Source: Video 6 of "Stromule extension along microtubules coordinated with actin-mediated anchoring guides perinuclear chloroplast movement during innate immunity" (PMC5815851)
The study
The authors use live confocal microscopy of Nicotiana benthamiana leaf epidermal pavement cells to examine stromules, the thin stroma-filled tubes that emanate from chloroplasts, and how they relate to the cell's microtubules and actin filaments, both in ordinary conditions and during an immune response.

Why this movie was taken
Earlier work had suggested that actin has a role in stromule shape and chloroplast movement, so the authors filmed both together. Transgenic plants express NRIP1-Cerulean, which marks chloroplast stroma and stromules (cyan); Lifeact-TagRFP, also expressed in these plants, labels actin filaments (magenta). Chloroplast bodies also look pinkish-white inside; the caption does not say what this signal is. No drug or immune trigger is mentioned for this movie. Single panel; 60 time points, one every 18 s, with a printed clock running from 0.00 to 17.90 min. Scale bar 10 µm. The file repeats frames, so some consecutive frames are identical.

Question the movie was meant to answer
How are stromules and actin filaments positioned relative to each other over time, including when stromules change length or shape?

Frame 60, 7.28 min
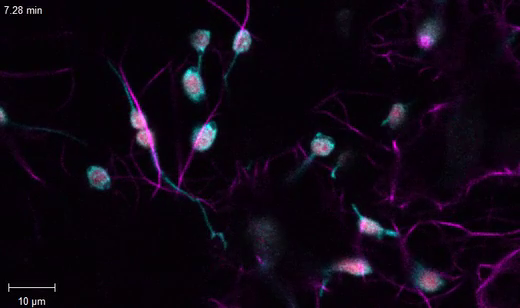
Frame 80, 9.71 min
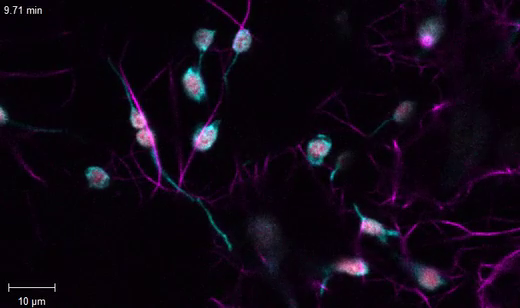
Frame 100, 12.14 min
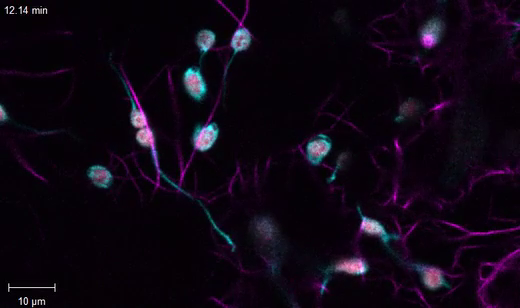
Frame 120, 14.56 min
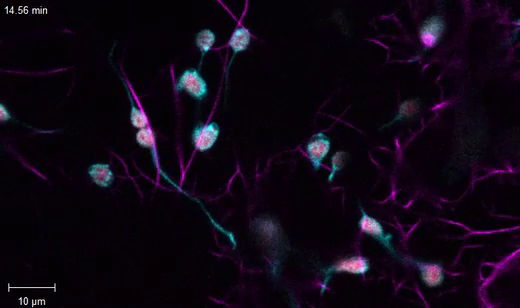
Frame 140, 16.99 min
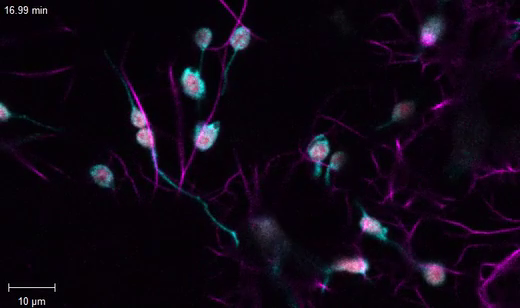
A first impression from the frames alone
A plastid loses its stromule, regrows one, and again meets the same actin filament end. Seen: the first stromule meets the filament end by about 9.4 min in a tip-to-end V, leaves by 10.3 and collapses to a stub by 11.8. A second tube starts from about 13.3, has its tip there from about 15.8 to 16.7, then falls back about 3 µm in one step. Inference: either the exit site and path are remembered (for example by a lasting microtubule), or the filament end captures tips. Chance overlap is less likely the second time, but one plastid is a small sample.

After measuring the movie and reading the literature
A retracted chloroplast tube re-extends toward one actin filament
One leaf chloroplast stretched a thin tube close to an actin filament, pulled it back to a stub, then stretched the stub out by a nearby but different route to roughly the same place before it fell partly back.

The first reader's explanations, a remembered path or capture by a filament end, are not supported. Capture by an end fails because the filament is not shown to end there: the paper's own still of this movie, with an arrow on this very tip, shows actin continuing past it, and averaged early frames agree. A remembered path is weakened because the two tubes run 0.4-1.1 um apart through most of their middle and land at different points. Neither microtubules nor ER are labelled, and there is no z-stack, so guidance and contact cannot be tested here.

What is seen, in one chloroplast, is two visits to roughly the same place. The first tip stays near the faint tail of the filament from about 8.5 to 10.0 min, at a gap of 1.0-1.5 um from the bright part. During this visit the body moves 1.5 um away while the tip stays put. The tube then shortens to a stub. The stub never disappears, so re-use of the exit site needs no memory. A second extension from about 13.6 min overlaps the filament within resolution from 15.8 to 16.7 min, then shortens about 2.9 um in one 18 s step.

The stationary first tip fits a tether, but on one visit only; on the second the body moved toward the tip. That actin is the tether is inference. The paper reports 77% of retracting tips pausing at actin, but ER contacts also hold and release stromules. Chance is not excluded: 15-24% of directions at this radius reach within 0.5 um of actin, more with a laxer threshold, and the first contact itself fails the strict criterion.

The count is against generality. By eye, two chloroplasts in this movie collapsed a long tube and extended again. This one returned; the one at the centre lost its lower-left tube by about frame 79 and later extended straight down instead. In other movies, Video 9 re-extends on a different line, Video 2 on varying lines, and Video 7 not at all: 0 of 3 show the return.

The source paper contains most of this: the tip itself in Fig 6A, whose legend calls such tips not actin-associated while the text says they reached actin, plus re-extension in Fig 8B. Repeated stromule cycles and held tips are known elsewhere. Only the second visit of one chloroplast is left as new, a small case of known behaviour.

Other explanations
1. Chance overlap with actin, about 0.4 for at least one contact (can hold together with the best explanation). For: at the same radius 15-24% of directions fall within 0.5 um of thresholded actin, or 56-62% within 0.6 um with a laxer threshold; the shared exit pole makes the visits non-independent. Against: the tip stays about 1-1.5 min each time. The test is not decisive: at stricter thresholds neither real contact is scored.
2. Capture by a filament end, about 0.03. Against: the filament continues past the contact.
3. Path memory on one lasting microtubule, about 0.12. For: same pole and sector. Against: paths 0.4-1.1 um apart, and another chloroplast in this movie re-extends in a new direction. Body shift may explain part of the separation.
4. ER contact holding the tip, about 0.2: such contact pulls out and releases stromules (PMC10726010); ER is not imaged.
5. Focus change mimicking loss, under 0.1: body and filament dim, but the stub stays bright while the tube shortens gradually.

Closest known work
Nearest: PMC5815851 (opened, the source). Same: this very tip is marked in Fig 6A, and Video 9/Fig 8B show retraction to an actin anchor then re-extension on a microtubule. Differs: there retraction stops at the anchor; here the tube goes back to a stub and returns. Left as new: one chloroplast's second visit.
PMC5498514 (opened): several stromule initiations and retractions per plastid near the nucleus; tips anchored while the organelles move apart. Differs: anchored at or near the nucleus.
PMC10726010 (opened): ER contact pulls a stromule out, quick retraction when contact breaks. Differs: ER, not actin.
PMC4719081 (opened): stromules grow from small protrusions and retract to beaked plastids, as the stub here.
Gunning 2005 (outgrowth, retraction, tensioning, anchoring) is cited in these papers but not opened.
Searches 23-25, 31, 38 gave no title or opening about successive stromules at one actin site.

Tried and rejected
Two automatic trackers lost the tube or jumped to the neighbouring bundle; replaced by a path-based profile checked by eye, unreliable before 8.2 min. Random-angle chance test depends on threshold: neither proves nor excludes chance. In a check's plus/minus 25 degree sector test, the first-visit sector had no actin within 0.5 um at any threshold, so the first contact fails a strict criterion. Fixed-line filament profile drifted off the filament after about 11 min. Rejected readings: stromule lost then newly formed (stub persists); true filament end; general path memory (1 of 2 chloroplasts). Repeated frames and drift checked: duplicates only, about 2-4 px slow drift.

